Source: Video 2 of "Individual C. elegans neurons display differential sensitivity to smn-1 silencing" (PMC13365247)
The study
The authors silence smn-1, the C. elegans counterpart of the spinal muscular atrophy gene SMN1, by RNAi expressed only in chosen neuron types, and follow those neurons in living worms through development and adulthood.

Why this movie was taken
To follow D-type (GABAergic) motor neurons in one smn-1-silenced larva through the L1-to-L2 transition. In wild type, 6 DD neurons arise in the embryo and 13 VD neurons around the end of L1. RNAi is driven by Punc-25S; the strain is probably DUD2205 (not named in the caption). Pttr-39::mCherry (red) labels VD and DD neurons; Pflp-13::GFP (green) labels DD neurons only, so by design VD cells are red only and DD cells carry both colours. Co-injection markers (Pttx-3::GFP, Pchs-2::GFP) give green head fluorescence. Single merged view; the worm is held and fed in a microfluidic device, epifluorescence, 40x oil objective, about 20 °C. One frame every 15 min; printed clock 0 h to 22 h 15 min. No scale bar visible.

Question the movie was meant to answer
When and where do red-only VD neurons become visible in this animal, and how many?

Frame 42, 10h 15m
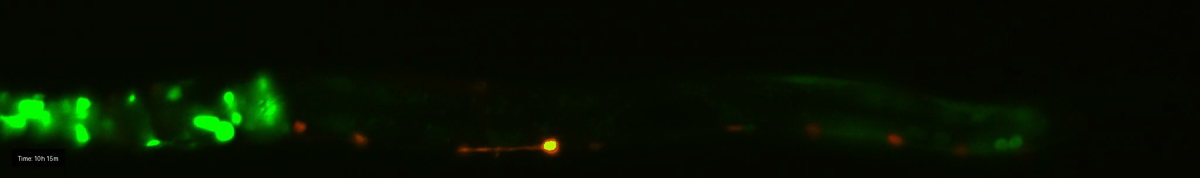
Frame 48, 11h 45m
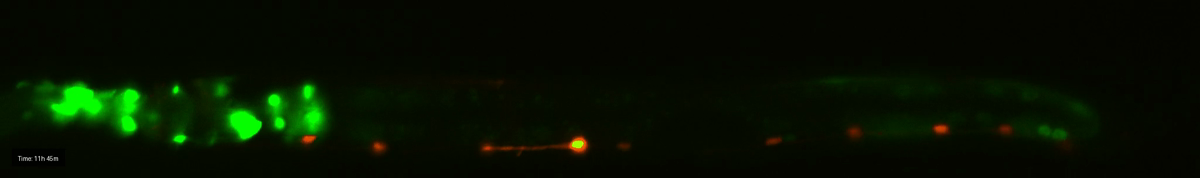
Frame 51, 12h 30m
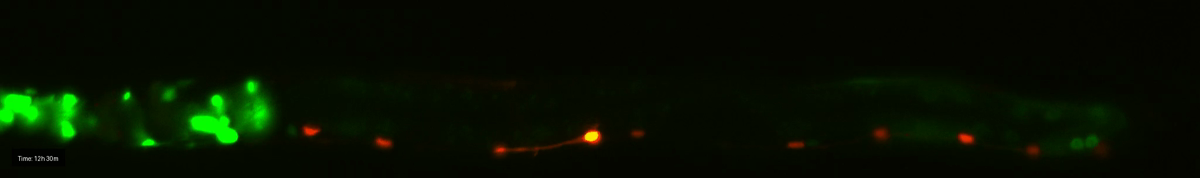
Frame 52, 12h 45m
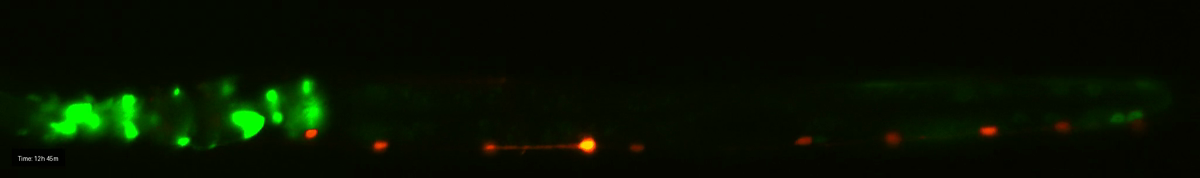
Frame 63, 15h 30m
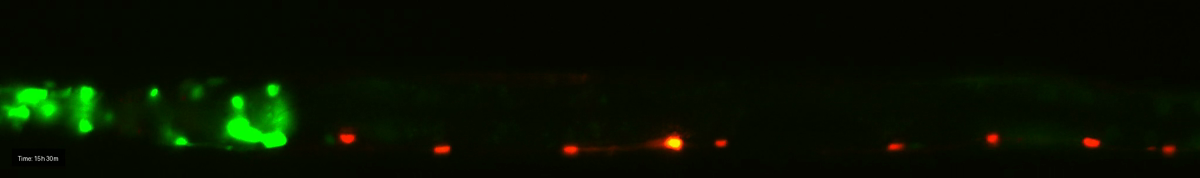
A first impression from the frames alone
The empty midbody interval may be normal VD spacing, with missing cells at the ends instead. Seen: the order is weak GFP spot, VD, a soma with some GFP, VD, bright DD, close VD, empty gap, VD with a GFP spot just behind, then four more. The bright DD began near the middle of the body. Known from wild-type cord order, as I recall it: two VDs commonly lie between successive DDs. Inference: if the bright DD is DD3, the cells on either side of the gap fit VD6 and VD7 with DD4 behind. The gap then needs no missing VD, and a shortfall would fall mostly in VD1, one of VD3/VD4, and VD12/VD13, where head glare, overlap or tail dimness could hide cells. This changes how the count of nine compares with 13.

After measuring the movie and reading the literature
Midbody gap is wider than normal cell spacing
In one smn-1-silenced larva the empty stretch behind the middle DD neuron probably lies between DD3 and DD4, but it is wider than in 22 older control worms, so one VD neuron (VD7 or VD8) is probably absent, unlabelled or out of place there.

There is no L2 control image and no cell-identity marker, so names here are inferred from spacing.

The description holds: weak green spot, VD, a soma at a green spot, VD, bright DD, close VD, gap, VD with a green-only spot just behind, four more. The green spots fall where DD1, DD2 and DD4 should be if the bright cell is DD3, so the first reader's DD naming is probably right. The gap is real: averaging 47 frames shows no soma, though a neurite about forty times dimmer than the somata is visible.

The step to "the gap is normal spacing" does not survive the paper's own controls. With DD3 at 0 and DD4 at 1, 21 of 22 control strips have a red soma at 0.39-0.71, labelled VD7 in Fig 1A, and VD8 overlaps DD4. In this one larva nothing is there; the next cell stays at 0.92. Fitting the six cells from the close VD to the tail, the reading with VD7 absent puts 6 of 6 within 2 SD, VD8 absent 5 of 6, and the first reader's naming 3 of 6. The VD8 position in that fit was assumed rather than measured, and the last two cells fit either naming.

Silenced L4 worms in Fig S3 point the same way: the mid-interval VD is seen in 6 of 16, against 21 of 22 controls (p = 0.00015; by eye, not blinded). The same count also limits my reading. Five of those sixteen, and Video 1, have a soma at 0.73-0.85, which no control shows. So a VD may be displaced under silencing, and this larva's cell at 0.92 may be a displaced VD7, with VD8 the one unseen, or hidden.

Controls usually show 11 of 13 VDs. Nine is then best read as eleven minus two: one of VD4/VD5, and one of VD7/VD8. The first reader was plausibly right about VD1, VD13 and a loss in front of DD3, but probably wrong to spare the midbody.

Further cautions: controls are L4 or adult; one control lacks the mid soma and has a step of 0.70, close to this larva's 0.74; lack of mCherry is not lack of a cell; late appearance is open.

The paper gives totals and says some VDs failed to appear; it does not name them. What is added is a likely position for one absence and a rough count at that position. Whether this position is hit more than others was not tested. L2 control stacks on the same device would settle the naming.

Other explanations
1) First reader: gap normal, e = VD7, f = VD8, g = VD9, h = VD10, i = VD11 (about 12%). For: two separate VDs between DD3 and DD4 is the right number, and h and i fit (z 1.1, 0.3). Against: e, f, g are 5.0, 4.0, 2.9 SD off.
2) All cells present but moved: VD7 shifted back to e, with VD8 hidden beside it (about 15%). For: somata at 0.73-0.85 in 5 of 16 RNAi L4 worms and V1. Against: e averages as one soma.
3) The bright cell is not DD3 (about 15%, overlaps the others). Against: DD1-like and DD2-like green spots in front, and V1, where the authors name DD3, has similar spacing.
4) Focus or display hides a soma (about 5%). Against: a neurite about 40 times dimmer is seen.
5) Late appearance after 22 h: not excluded. VD counts rise slightly from L2 to L4, but 10 of 16 L4 RNAi worms still lack the mid cell.

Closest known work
PMC13365247 (source, opened): nearest. Same strain type and the same VD loss, counted as totals. Left as new: a likely position for one absence in this movie, and a by-eye count that the mid DD3-DD4 VD is often lacking at L4; the authors' own images already show it.
PMC12393719 (VNC-Dist, opened by keyword): normalised DD, DA and DB positions at L1; no VDs or smn-1 found in the passages read.
PMC7252317 (bec-1, opened by keyword): fewer or late D-type cell bodies in adults; different gene, no positions.
PMC6325564 (smn-1 and GABA transmission): abstract opening only, not opened.

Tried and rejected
Straightened 47-frame average for a dim mid-gap soma: none. Green/red ratio of g, to test whether it is DD5: no GFP above neighbours. V1 as spacing reference: also RNAi with its own missing cells. Four searches for an L2 VD position map or earlier report: none found. Whether b is VD3 over DD2 or DD2 itself gaining mCherry is unsettled; in the second case the VD count is eight. Whether other VD positions are lost equally often in Fig S3 was not counted, so specificity to this position is untested.

